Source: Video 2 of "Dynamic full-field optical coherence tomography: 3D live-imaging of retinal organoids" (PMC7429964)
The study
The authors use dynamic full-field OCT (D-FFOCT), a label-free method that measures temporal fluctuations of back-scattered light caused by motion inside cells, to image living retinal organoids derived from human induced pluripotent stem cells (hiPSCs).

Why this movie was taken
It follows one unstained 28-day-old organoid (optic vesicle stage) in a single optical plane, 50 µm deep, kept close to 37 °C. One image per min for about 3 h; each image is typically computed from 512 camera frames at 100 Hz. Hue is mean fluctuation frequency (blue slow, green intermediate, red fast); brightness is fluctuation amplitude; dull colour means a broad frequency range. No colour is a stain or cell-type marker. The whole organoid is shown first (scale bar 50 µm); later, it stays on the left with coloured boxes while magnified views of those zones play on the right (in the last frame, two views, scale bars 10 µm) with their own clock. The left image in the last frame still reads 0 min.

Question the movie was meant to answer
Does the dynamic signal of cells differ between parts of the organoid, and does it change over three hours?

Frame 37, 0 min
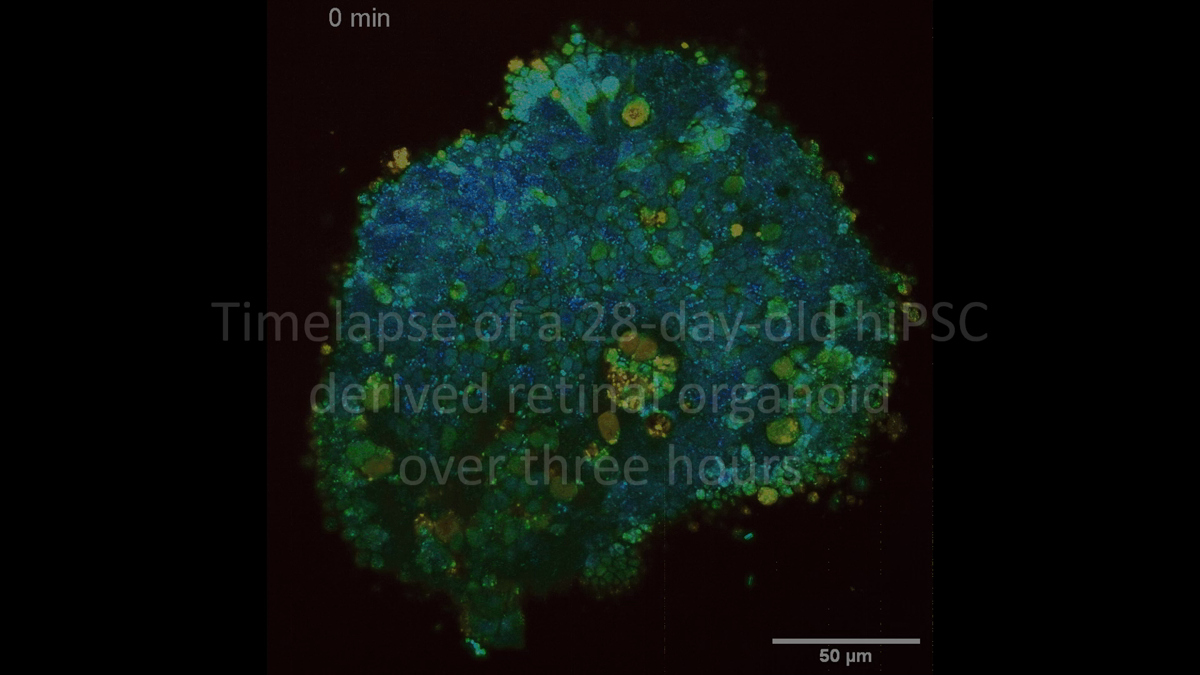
This human retinal organoid is at the optic vesicle stage, when such tissue is known to consist mainly of dividing neuroepithelial progenitors on the way to becoming retina. In living cells, motors, the cytoskeleton and metabolism keep mitochondria and vesicles moving, so scattered light fluctuates. The signal therefore reports intracellular motion, not cell identity, and the movie asks whether it differs between regions and shifts within hours.

At the start, the tissue is already heterogeneous. Closely packed cells, under 10 µm across, fill most of the section and fluctuate slowly, with fine slow puncta among them that are probably organelles or vesicles. These cells are likely the progenitors. Scattered through them are rounder, often larger cells with faster fluctuations, and a granular cluster of fast bodies sits in a pocket below the centre. Such cells could be stressed or dying, with contents moving more freely, but rounded mitotic cells or another cell type could also fit some of them. Fast, rounded bodies also stud the outer edge, perhaps cells or blebs being shed. At the top, a group of elongated cells fans toward the surface with strong, intermediate-speed motion. The lower-left tissue is dim, from weaker activity or poorer light return at this depth. One frame cannot show fate.

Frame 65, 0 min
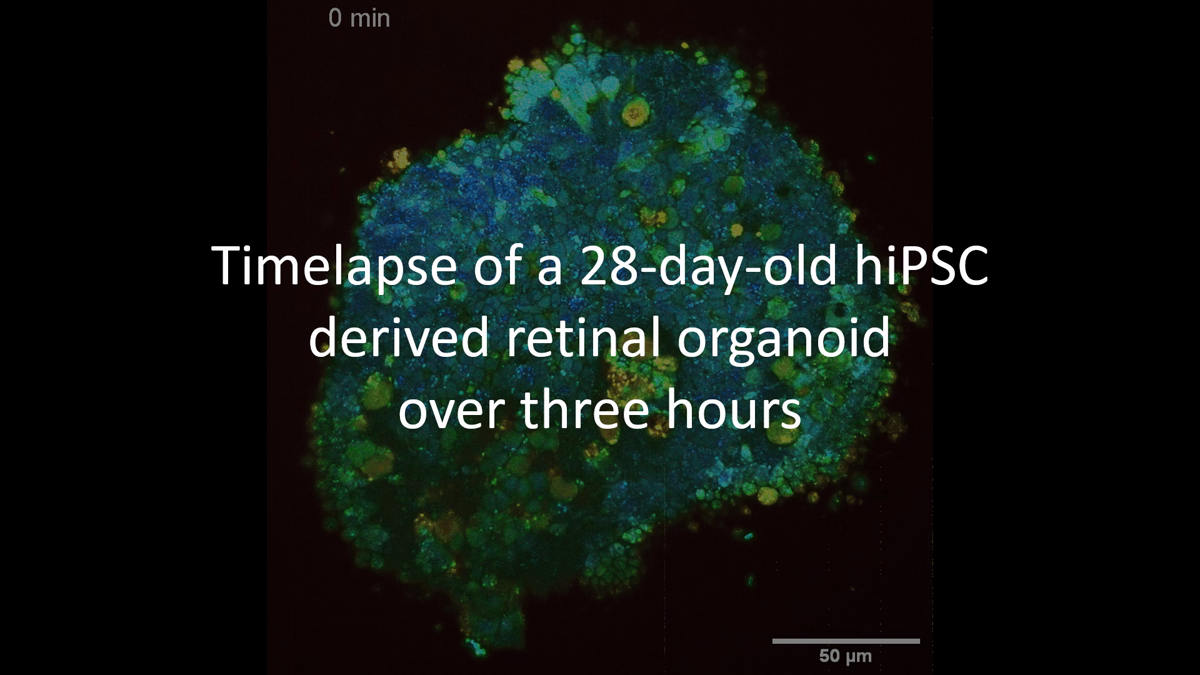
The organoid has not moved on in biological time: the clock still reads 0 min, and the slow-fluctuating packed cells, the scattered fast round cells and the fan of elongated cells near the top all keep the same positions and signal. The fast-cell cluster below the centre is now partly hidden by the title, so its altered look there is not a change in the cells.

This one image already contains motion, because it summarises about 5 s of organelle and cytoplasmic movement in each cell. It therefore shows how regions differ at the outset, but not whether any cell is stable, dividing or dying. Those slower processes, which run over minutes to hours, can only be read by comparing successive images, so the fate of the fast round cells remains open.

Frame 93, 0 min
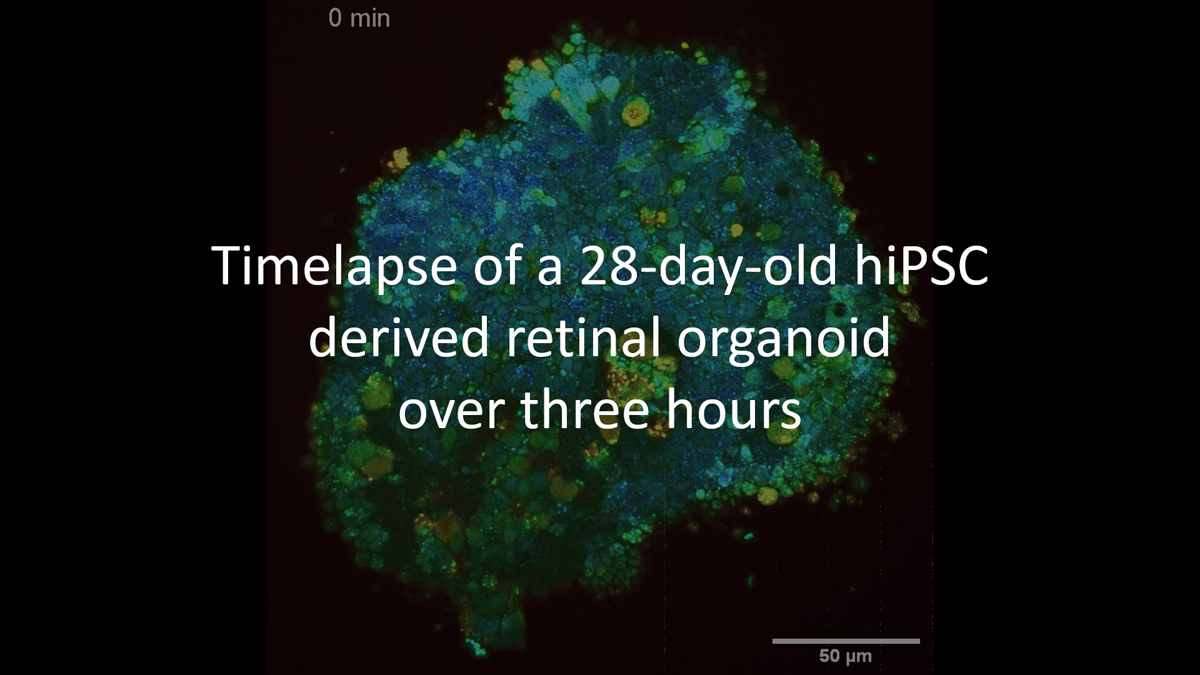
The organoid has not advanced: the clock still reads 0 min, and every cell keeps its position and signal, so this is the same sample of intracellular motion held under the title. It adds no evidence of division, death or migration, and the sameness cannot be taken as stability of the tissue.

The starting state does show one more regional difference. In the dim lower-left tissue, rounded cells are still individually outlined and fluctuate at intermediate speed, whereas the packed cells above them fluctuate slowly. Weaker light return would lower the amplitude but would not by itself be expected to speed up the fluctuations, so these cells probably differ in internal motion too, although noise could bias the frequency where signal is weak. At the lower margin, a small rounded mound of closely fitted cells shares this intermediate, low-amplitude activity; its identity is unknown.

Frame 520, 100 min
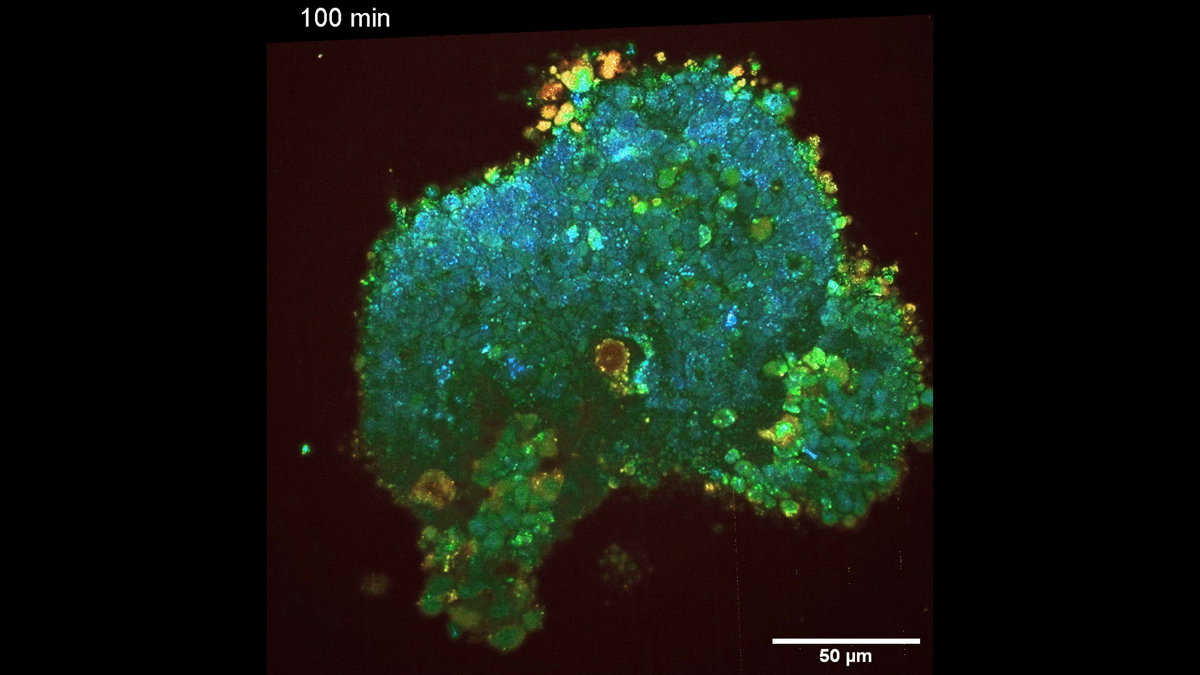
The organoid is remodelling within 100 min, but its packed cells, probably the progenitors, keep their slow fluctuations, so this difference between regions persists. In the central pocket, several large fast bodies and many small bright ones at about 16 min give way to two large bodies beside a smaller bright cluster by 67 min, and now to a single one beside a dark space. Dying cells breaking up and being cleared, perhaps by neighbours, would fit, though no engulfment is seen.

The strongly active fan at the top is gone by 33 min; fast rounded cells later gather at that edge and fluctuate faster still, probably stressed or shedding cells. Below, intermediate-speed cells form a distinct stalk, the right lobe bulges, the lower mound becomes a faint, separate clump, and the margin between stalk and lobe turns concave, while the section loses about a tenth of its area. Tilting of the organoid probably explains part of this: against the authors' depth stack of the same organoid, the top and the left come to match tissue roughly 8 and 20 µm shallower, the right lobe tissue about 9 µm deeper, and the upper right hardly shifts. A uniform focus drift would not do that; rolling could, and so could compaction of the tissue itself.

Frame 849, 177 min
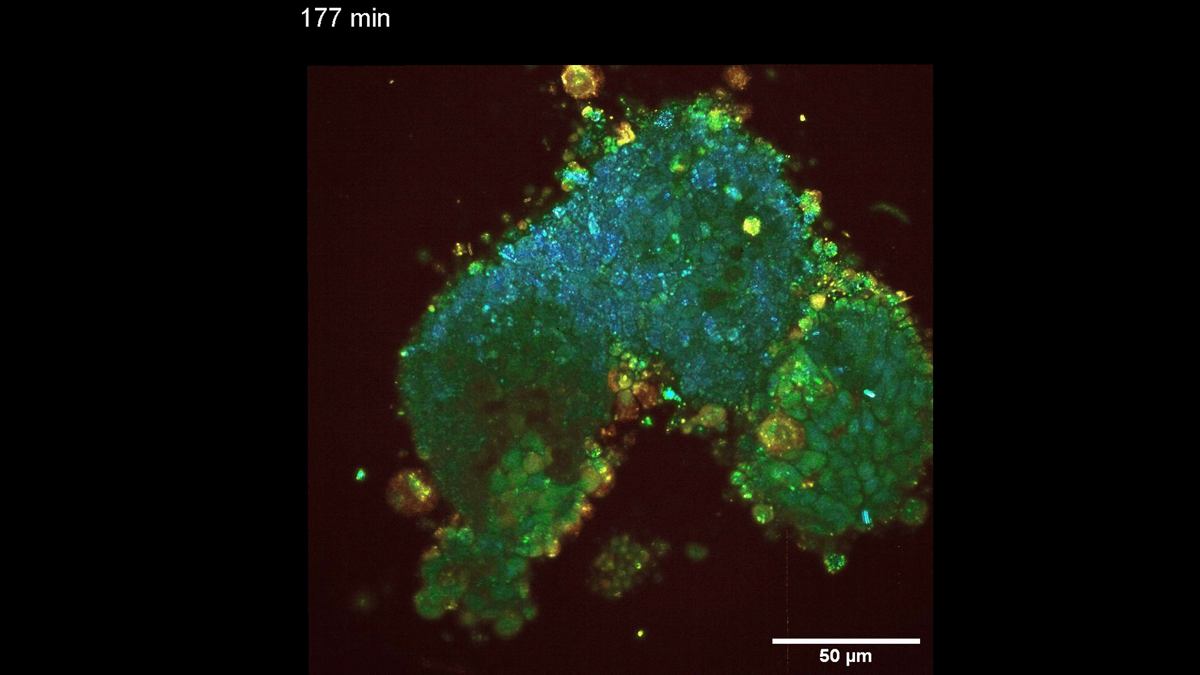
The organoid's section is splitting into lobes joined by an arch of packed cells, probably the progenitors, that still fluctuate slowly. By 114 min the central pocket and its large fast body are gone, while the tissue around the pocket looks much the same from minute to minute; that favours a local closure or exit of the body over a sudden change of depth. The margin between stalk and right lobe, already concave at 100 min, then dents rapidly inward between about 121 and 142 min, and by 177 min fast, rounded cells line a deep cleft that ends near the old pocket. Over these 77 min the section loses about a fifth of its area.

The authors' depth stack of the same organoid shows no such cleft in the sampled planes from its surface to about 75 µm deep, so a fold, tear or retraction of the tissue is likelier than drift of the plane into a recess that was already there. The lower-left tissue dims over a wider area, while dull, intermediate-speed cells fill more of the right lobe. A large fast cell at the lower-left margin progressively protrudes and is almost detached by 177 min, and the upper edge draws away from similar cells, which suggests shedding. Inside the arch, a dull round cell gives way after 165 min to a smaller, brighter body, possibly a dying cell condensing.

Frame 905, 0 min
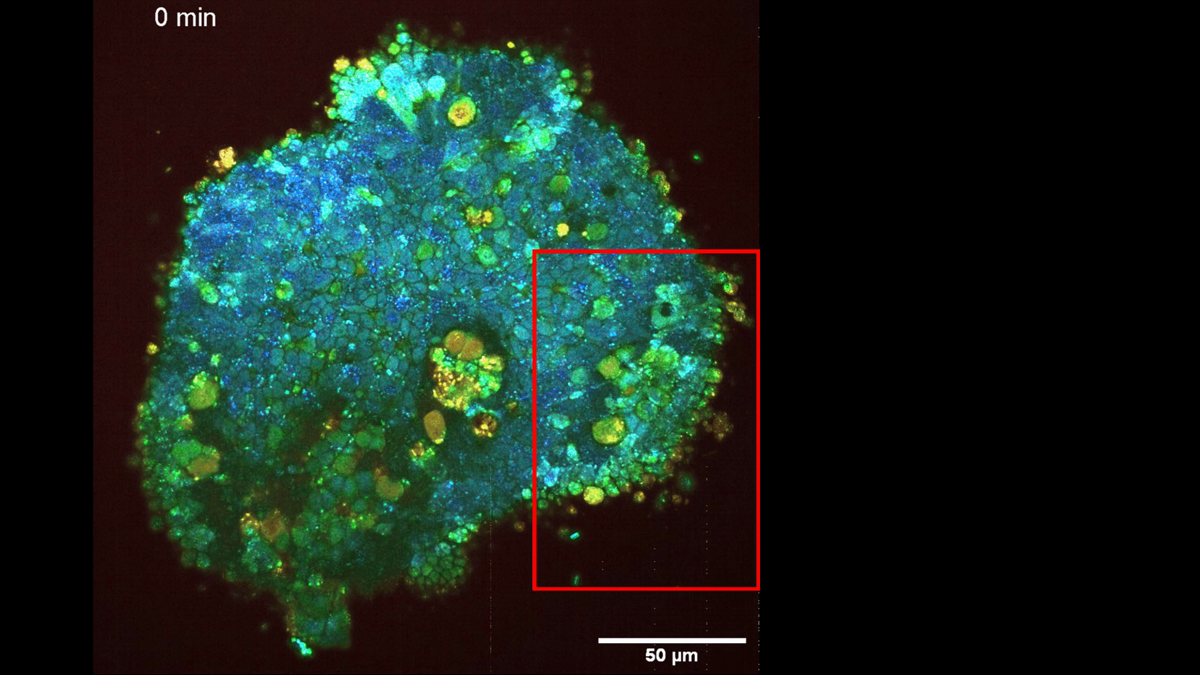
The organoid has not reassembled: the clock is back at 0 min and this is the starting section again, unchanged while held, so nothing here is recovery or fusion of the lobes.

The box picks out the future right lobe, where slow, packed cells, probably progenitors, meet a patch of stronger, intermediate-speed cells near the outer edge. A few rounder, faster cells lie among them, and one small dark gap is ringed by active cytoplasm, perhaps a vacuole or a tiny lumen. By 177 min intermediate-speed cells filled much of this lobe. Because such cells were already here at the start, the later pattern could come from the patch expanding, from neighbouring cells speeding up their internal motion, or from the plane moving deeper into the same population. Following individual cells minute by minute could help separate these.

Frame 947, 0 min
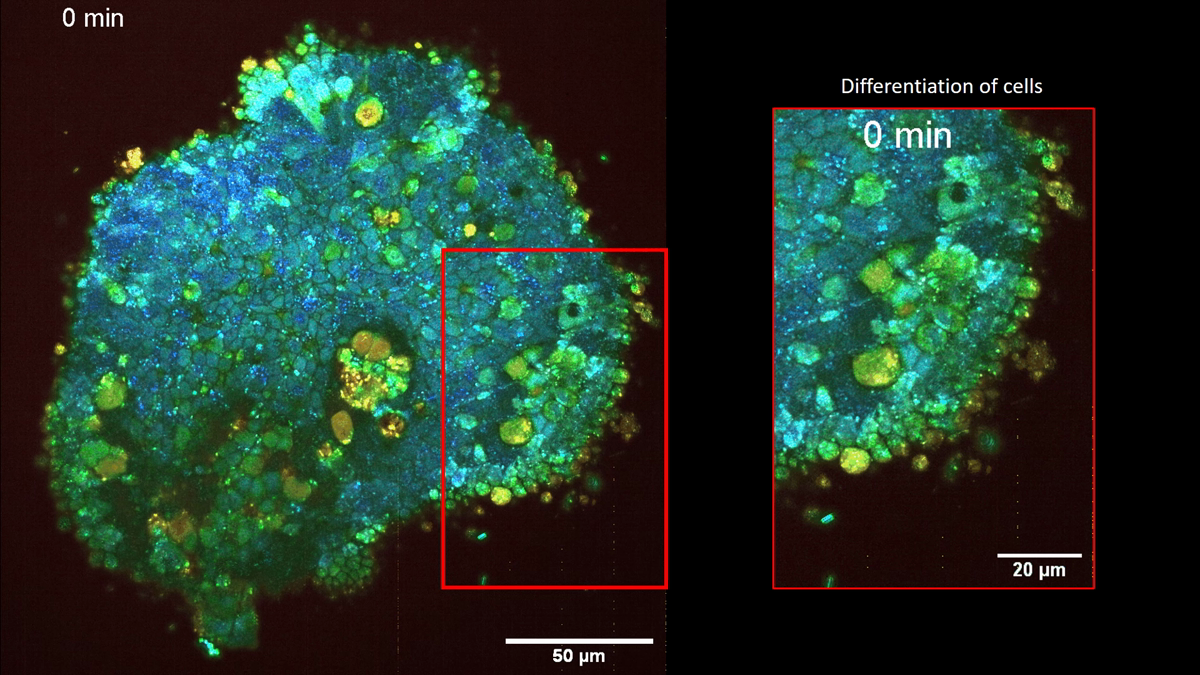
The organoid has not changed: both clocks read 0 min, and the enlarged right lobe is the same starting section. The authors label this lobe "differentiation of cells", so they read its later change as progenitors maturing. That is plausible, because cells leaving the progenitor state reorganise their cytoskeleton, mitochondria and metabolism, which could alter internal motion. Differentiation usually takes days, though, and without a fate marker three hours of faster fluctuation could equally mean stress or a shift in the plane.

The enlargement shows what has to be followed. Slow, closely fitted cells about 7 µm across, probably progenitors, border the intermediate-speed patch, and a fast round cell of about 11 µm sits beside it. Among the packed cells, several converge on a small, faster star-shaped spot, perhaps a tiny lumen or the remnant of a dying cell. The dark gap noted earlier is roughly 4–5 µm wide, so a nucleus with little internal motion is also possible.

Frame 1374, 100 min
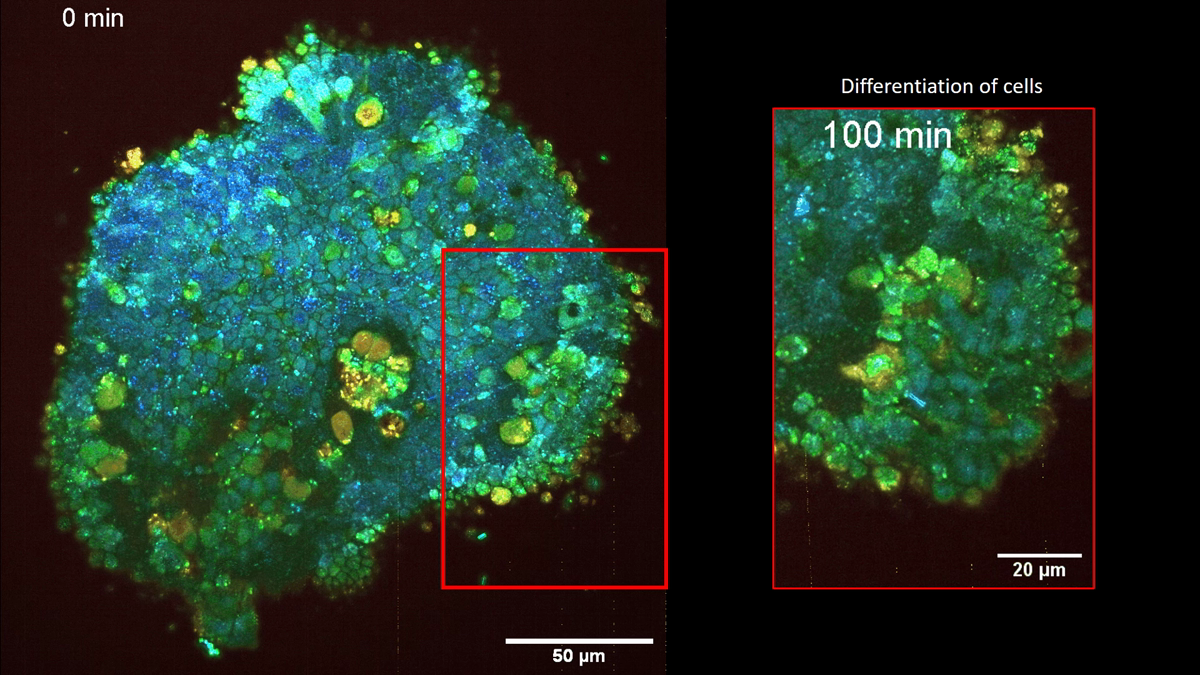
The right lobe is being repopulated gradually rather than simply speeding up. By 100 min, closely packed, dull cells with slow-to-intermediate fluctuations fill its outer part, bordered inward by a curved band of faster, brighter cells and a widening dim zone. Differentiation could alter internal motion, but the movement of other cells into view is better supported. Rounded cells come into view just beyond the lower margin from about 17 min and are part of its outline by 83–100 min. In the authors' depth stack of the same organoid, similar closely packed cells already lie a few to 15 µm deeper in this lobe, and the lobe in this plane comes to match progressively deeper tissue, by about 9 µm. Tilting or bulging that lifts existing cells into the plane could therefore explain much of this.

The large fast round cell gives a clearer sequence: it stays smooth until about 33 min, turns granular by 49–66 min, and is irregular and angular by 100 min, with a bright body inside. It is probably degenerating, though a phagocyte holding engulfed material would also fit. The fast cell above it rounds up, then shrinks after 66 min. The dark gap narrows and disappears between about 37 and 54 min, through closure or loss from the plane.

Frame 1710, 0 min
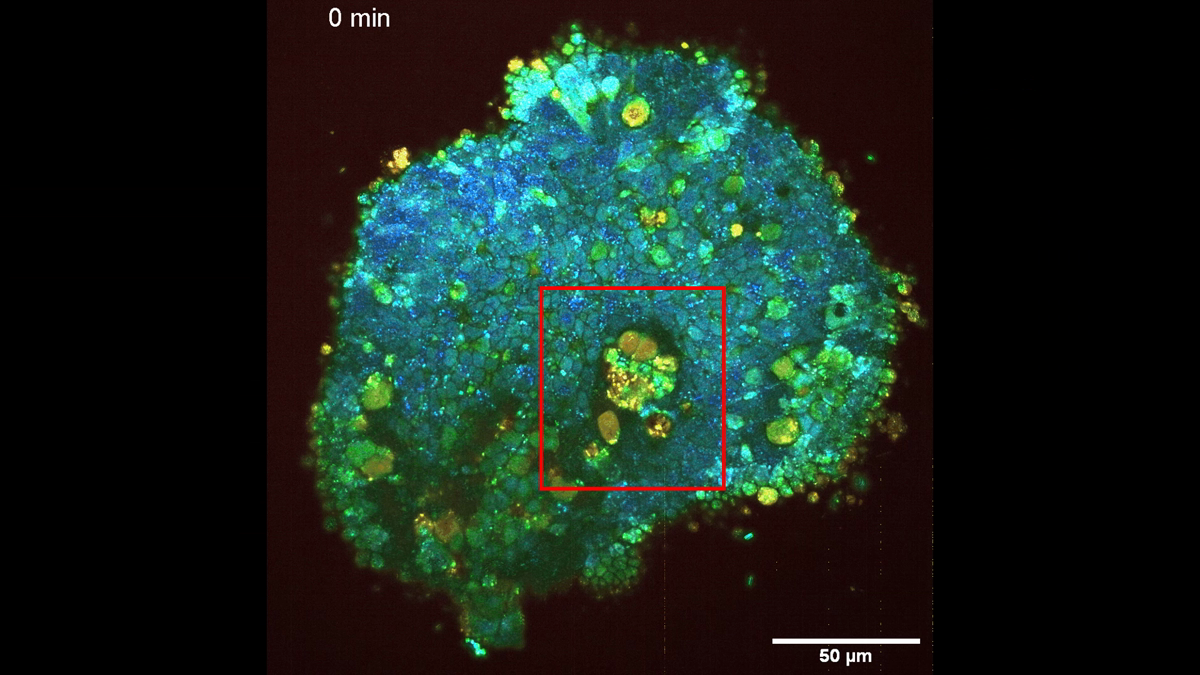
The right lobe is becoming a distinct compartment in this section. Between 113 and 140 min its dull, intermediate-speed cells pack the interior, while the faster, brighter cells become confined to a thin line facing the slow-fluctuating tissue; by 153–167 min this line sharpens into a boundary. Maturing cells sorting from progenitors could do this, but similar closely packed cells lie deeper in this lobe in the authors' depth stack of the same organoid, so bulging or tilting that brings them into the plane is at least as likely, with a fold forming the boundary. The movie gives no fate marker. A round body hangs off the lower margin from 140 min, consistent with shedding.

The large fast cell keeps a pointed process to about 140 min, then is round and granular by 153–167 min. That weakens my reading of steady degeneration: a phagocyte or a swelling, dying cell would fit, as would another cell entering the plane.

The clock is then back at 0 min, with the central pocket boxed. Its cluster, about 25 µm across, mixes smooth oval bodies with coarsely granular ones inside a dim surround, perhaps cells at different stages of dying.

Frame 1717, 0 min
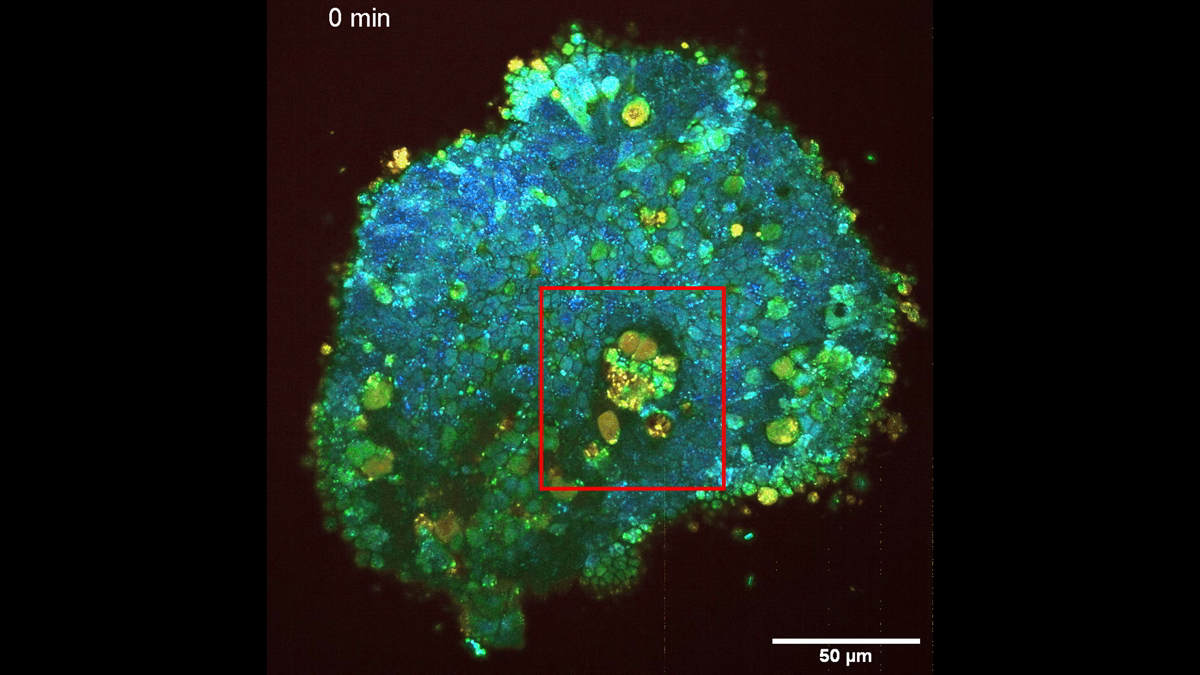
The organoid has not changed: the clock still reads 0 min and every cell keeps its place and signal, so this held section says nothing about whether the pocket's cells are stable, dying or being cleared.

The starting state does help frame the question. Two smooth, fast bodies, each about 7 µm across, press together at the top of the pocket, above the coarsely granular mass. Cells rounding up before they fragment could look like this, but a recently divided pair cannot be excluded. The dark rim suggests a fluid-filled space, perhaps a small lumen collecting shed cells, although weakly scattering material would also look dark. Slow, closely packed cells, probably progenitors, continue almost up to this rim, so any stress or death seems local. It is not unique to the pocket, though: a fast round cell with a granular centre lies below the top edge, and a smaller granular cluster sits between them.

